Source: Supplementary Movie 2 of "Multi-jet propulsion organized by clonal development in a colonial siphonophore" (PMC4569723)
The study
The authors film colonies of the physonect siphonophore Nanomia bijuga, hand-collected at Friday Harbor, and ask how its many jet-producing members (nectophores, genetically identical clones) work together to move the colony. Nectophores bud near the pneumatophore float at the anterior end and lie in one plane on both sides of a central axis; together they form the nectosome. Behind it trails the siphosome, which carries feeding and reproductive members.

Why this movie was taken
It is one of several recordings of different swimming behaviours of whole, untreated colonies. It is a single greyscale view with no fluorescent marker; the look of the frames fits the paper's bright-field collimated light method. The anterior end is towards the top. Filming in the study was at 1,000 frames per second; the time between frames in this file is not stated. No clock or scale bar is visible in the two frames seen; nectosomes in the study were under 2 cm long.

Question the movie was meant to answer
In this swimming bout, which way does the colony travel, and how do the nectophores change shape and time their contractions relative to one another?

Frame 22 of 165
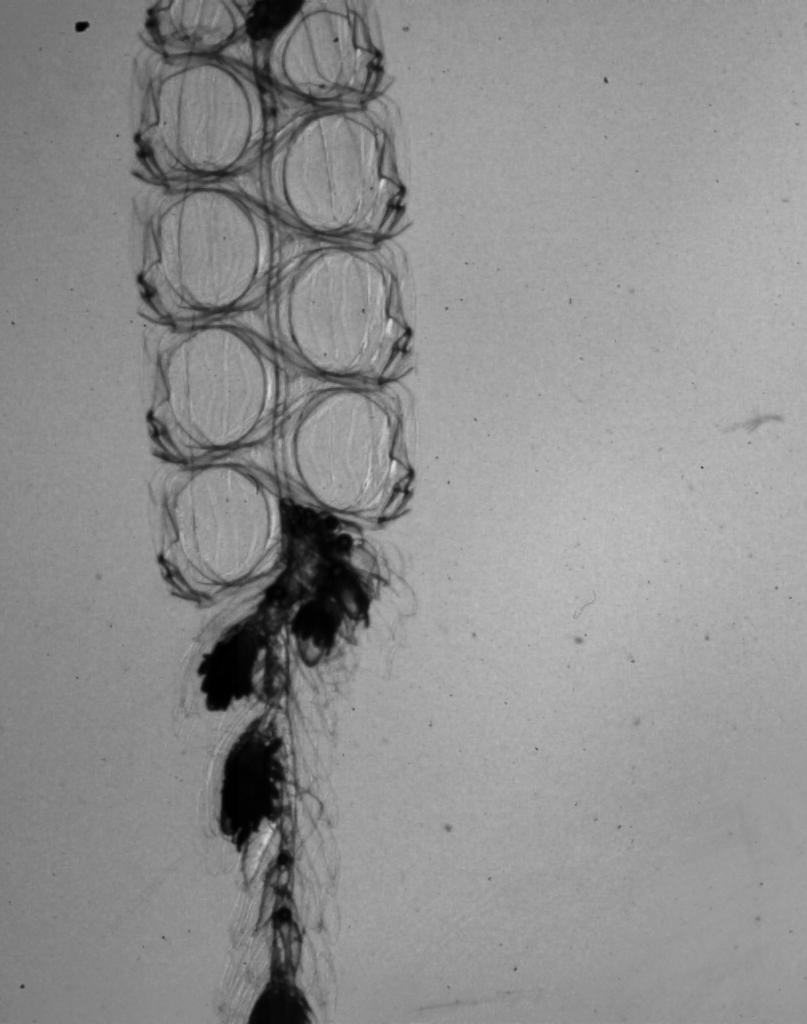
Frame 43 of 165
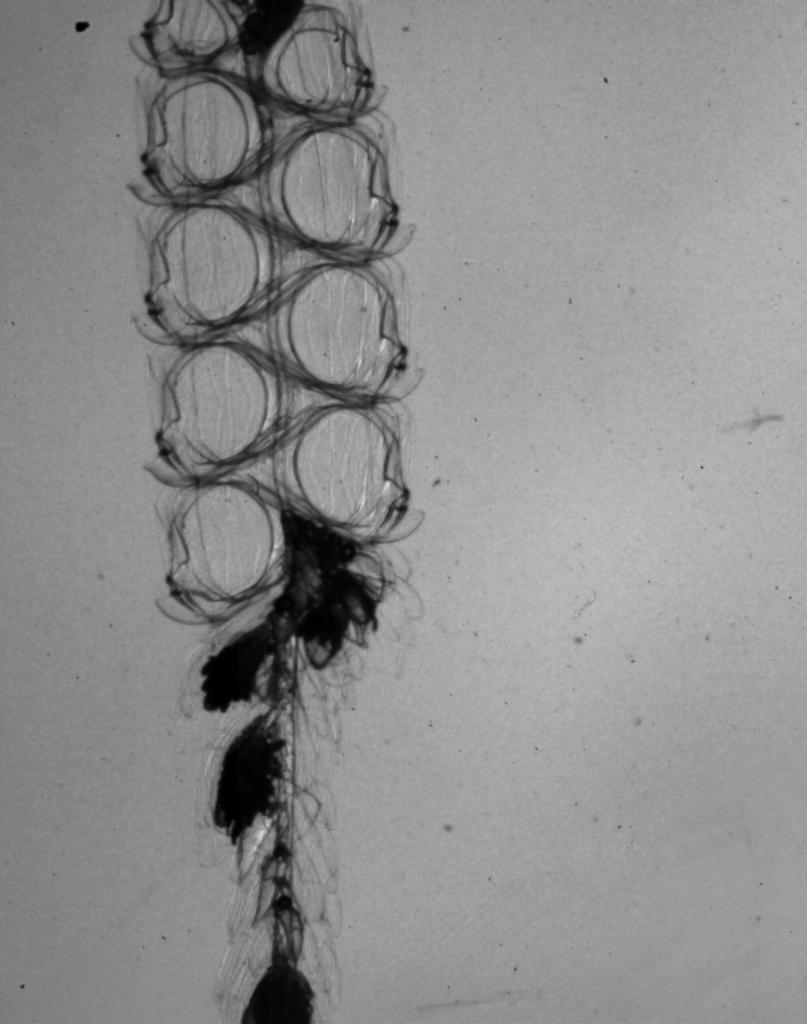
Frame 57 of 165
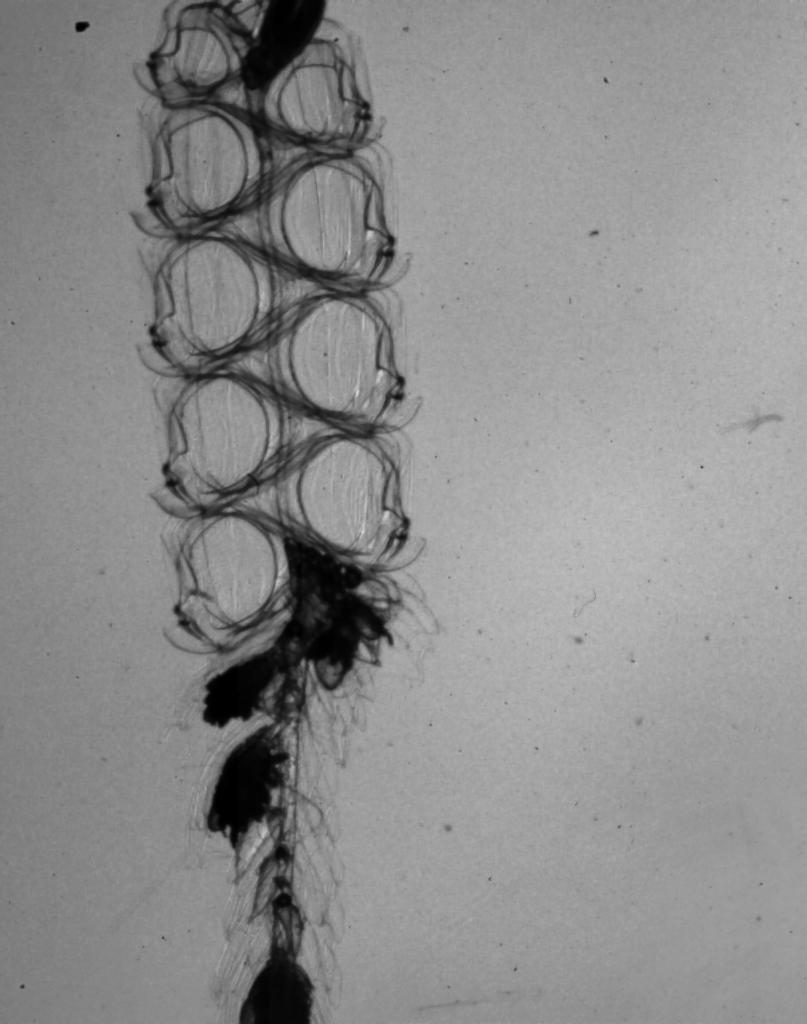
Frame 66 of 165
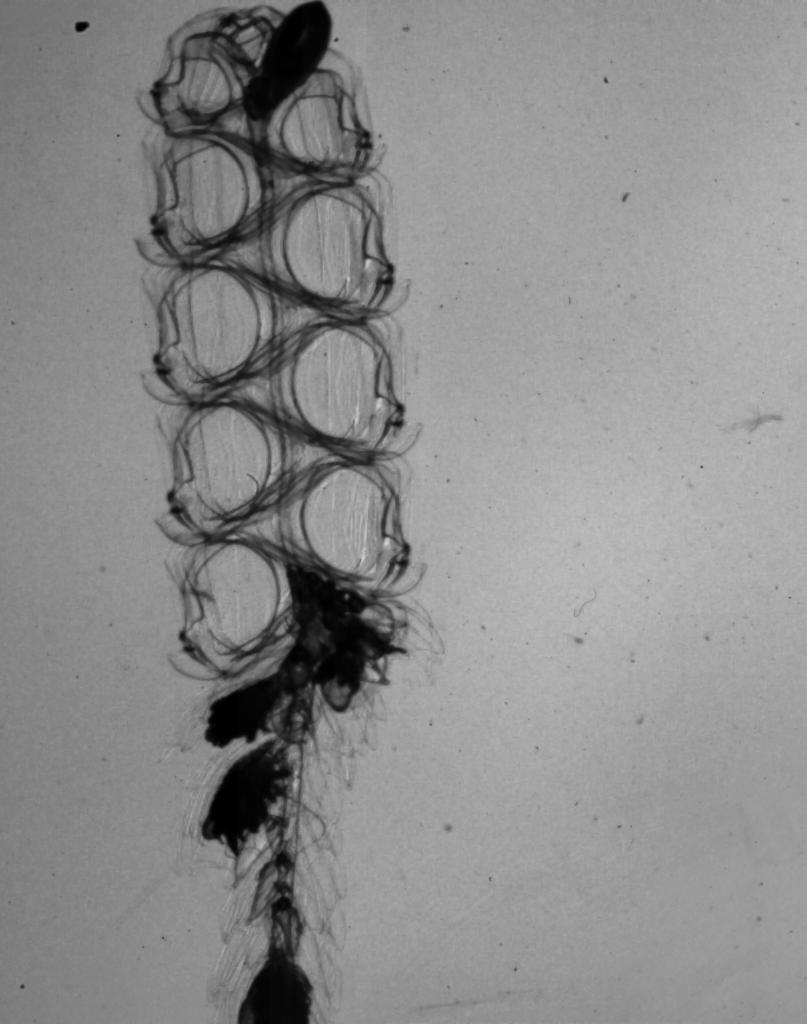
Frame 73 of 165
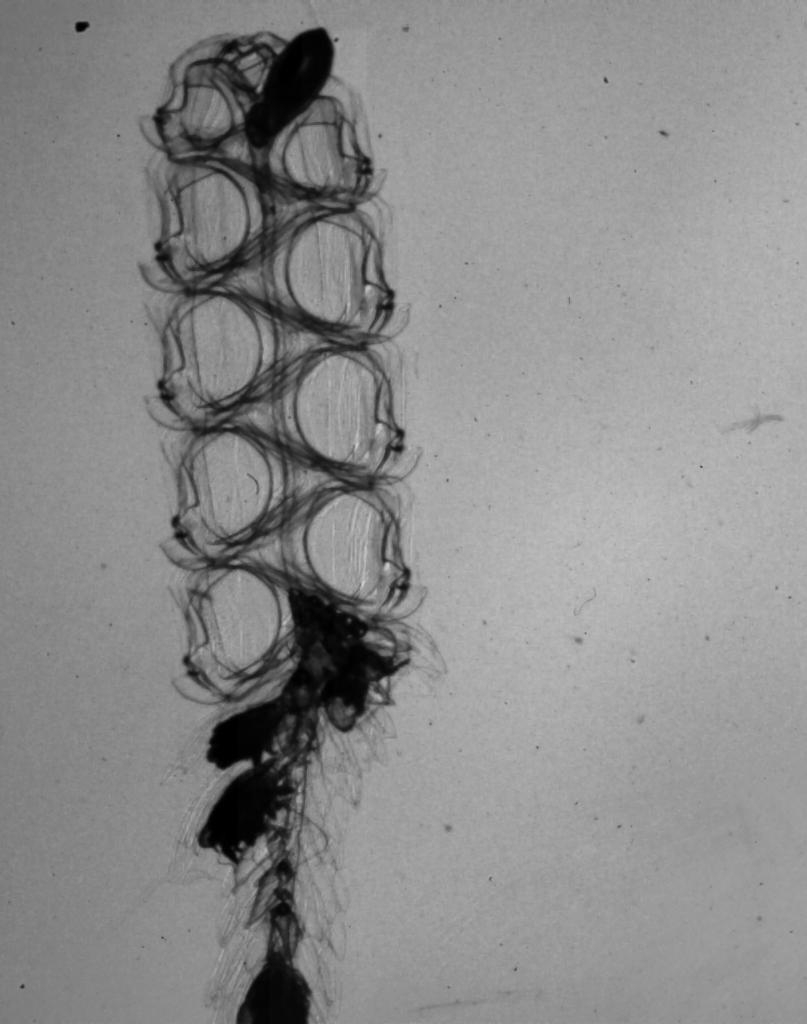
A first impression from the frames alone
The rear siphosome moves forward as the reverse swim begins. Stem nodes behind the side clusters stay in place until about frame 22, then shift forward by roughly a tenth of a bell length or a little more by 52 to 57, while the nectosome starts to move backward. A push from the nectosome cannot pull the rear forward. Active stem shortening recruited along with the bells is therefore likely, perhaps to shorten and stiffen the load before impact. Suction toward the colony or elastic recoil of a stretched stem are alternatives. One caution: the nearby still particles used to exclude a current include a speck that stays fixed for the whole movie, even when jetting bells pass close by, so it may be on the tank wall.

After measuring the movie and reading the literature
Trailing stem shortens as siphonophore colony reverses
In one filmed escape swim, this colony's trailing feeding stem shortened and brought its own rear end forward before the swimming bells drove the colony back, as the known fast muscle twitch of the stem would do, though the muscle itself was not tested.

The observation is real in the one reversal on film (1 of 1); no other movie of the paper contains one, so repetition could not be tested. No muscle or nerve was tested either, so the cause is inferred.

While the colony hangs at rest, the nodes of its trailing siphosome are fixed to a few hundredths of a pixel for eight frames. They then move toward the nectosome by about 10, 16 and 25 px at three levels, more the farther they lie from the nectosome-siphosome junction, or 8-18% of a bell. The junction hardly moves to frame 25. The siphosome is shortening, not drifting. It starts at frames 15-18, earlier than the first reader thought.

The base of the float moves first, then the velar flaps turn and the siphosome begins to shorten within a few frames of each other. Left bells narrow from frames 17-18, right bells from 22-28. The main backward movement of the nectosome starts near frame 30. Within the siphosome the front shortens first, while two middle segments are briefly stretched. The rearmost segment, however, shortens from about frame 22, while the middle is still stretched. A pull from the front is therefore not the whole story: either muscle shortens along the whole stem, or another force acts at the rear.

Four specks beside the siphosome move no more than about half a pixel; two of them are proven free in the water by their later travel, while another near the front clusters moves 0.9 px forward. A current large enough to carry the nodes is therefore unlikely. A simple tilt does not fit segments of opposite sign, although sizes do change by frame 51. The stem is elastic: in slow forward swimming it stretches with each jet and relaxes slowly. Recoil remains possible, but here no stretch precedes the shortening, which is also faster per frame if frame intervals are equal. An unchecked measurement in Movie 1 suggests shortening in forward swimming too, so I do not claim that it is special to reversal.

Active contraction of stem muscle is the best account, at about 0.8. It would be ordinary for Nanomia: stem muscle contracts along with the nectosome, with nerve-initiated twitches (PMC13327542), and giant axons excite the stem (PMC8987731). The source paper, in the passages, Fig 5 and Supplementary Fig 1 that I opened, treats bells, vela and colony motion only. A later study of reversals gives no siphosome length in what I read. Mackie's original papers could not be read. What is left as new is the measured timing in a free colony. Its purpose is untested.

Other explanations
1) Elastic recoil of a stretched stem, about 0.1. For: Movie 3 stem segments stretch and relax by several percent, and the rearmost segment shortens early. Against: colony fully static in frames 1-8, so a trigger is needed; release at the rear should shorten the rear before the front, yet 690-765 shortens by frame 18 and 918-985 only from about 22; Movie 3 relaxation is about 0.04% per frame against 0.2-0.4% here (assumes equal frame intervals, unstated). 2) Suction or current, about 0.05. Against: 4 of 4 distant specks stay within about 0.5 px while nodes move 10-25 px. For: only 2 of the 4 are proven free in water, depth is only inferred, one speck near the clusters moves 0.9 px, and no proven free tracer lies within the bracts. 3) Out-of-plane tilt, about 0.05. Against: early strains differ in sign between segments; cluster area and body width unchanged to frame 31. For: a curved tilt is not excluded by one view, and those sizes change by frame 51. 4) Camera drift or tracking error: excluded for the node shifts by fixed wall specks and by noise. 5) Push from the nectosome: wrong direction, and later.

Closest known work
PMC13327542 (opened, by passages), nearest: Nanomia septata, formerly N. bijuga; nectosome contractions are accompanied by contraction of longitudinal stem muscle, fast twitch nerve-initiated; giant-axon spike pairs give reverse swims. Same: stem muscle recruited with the swim. Left as new: measured shortening of the siphosome and its order in a freely swimming reversal. PMC8987731 (opened, by passages): giant axons in N. bijuga make the stem contract locally or over its whole length (citing Mackie 1971); calycophoran stem retracts in escape to cut drag. No reversal kinematics found. PMC6784285 (opened): reverse-swim velum, bell and jet kinematics; says orientation of the rest of the colony and kinematics are unchanged; no siphosome length found. Mackie 1964, 1976, 1978 were not available and may describe exactly this.

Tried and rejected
Optical flow smears motion into blank water; used only for order along the colony. Onset frames as a conduction speed: rejected, since a pulled heavy rear also lags. Speck table of a check mixed colony features with specks; replaced by a check. A pure 'rear is only pulled from in front' account: weakened by 918-985 shortening from about frame 22. Movie 1 cluster distances: not validated, reported but not used. Region-difference onsets superseded by template onsets.

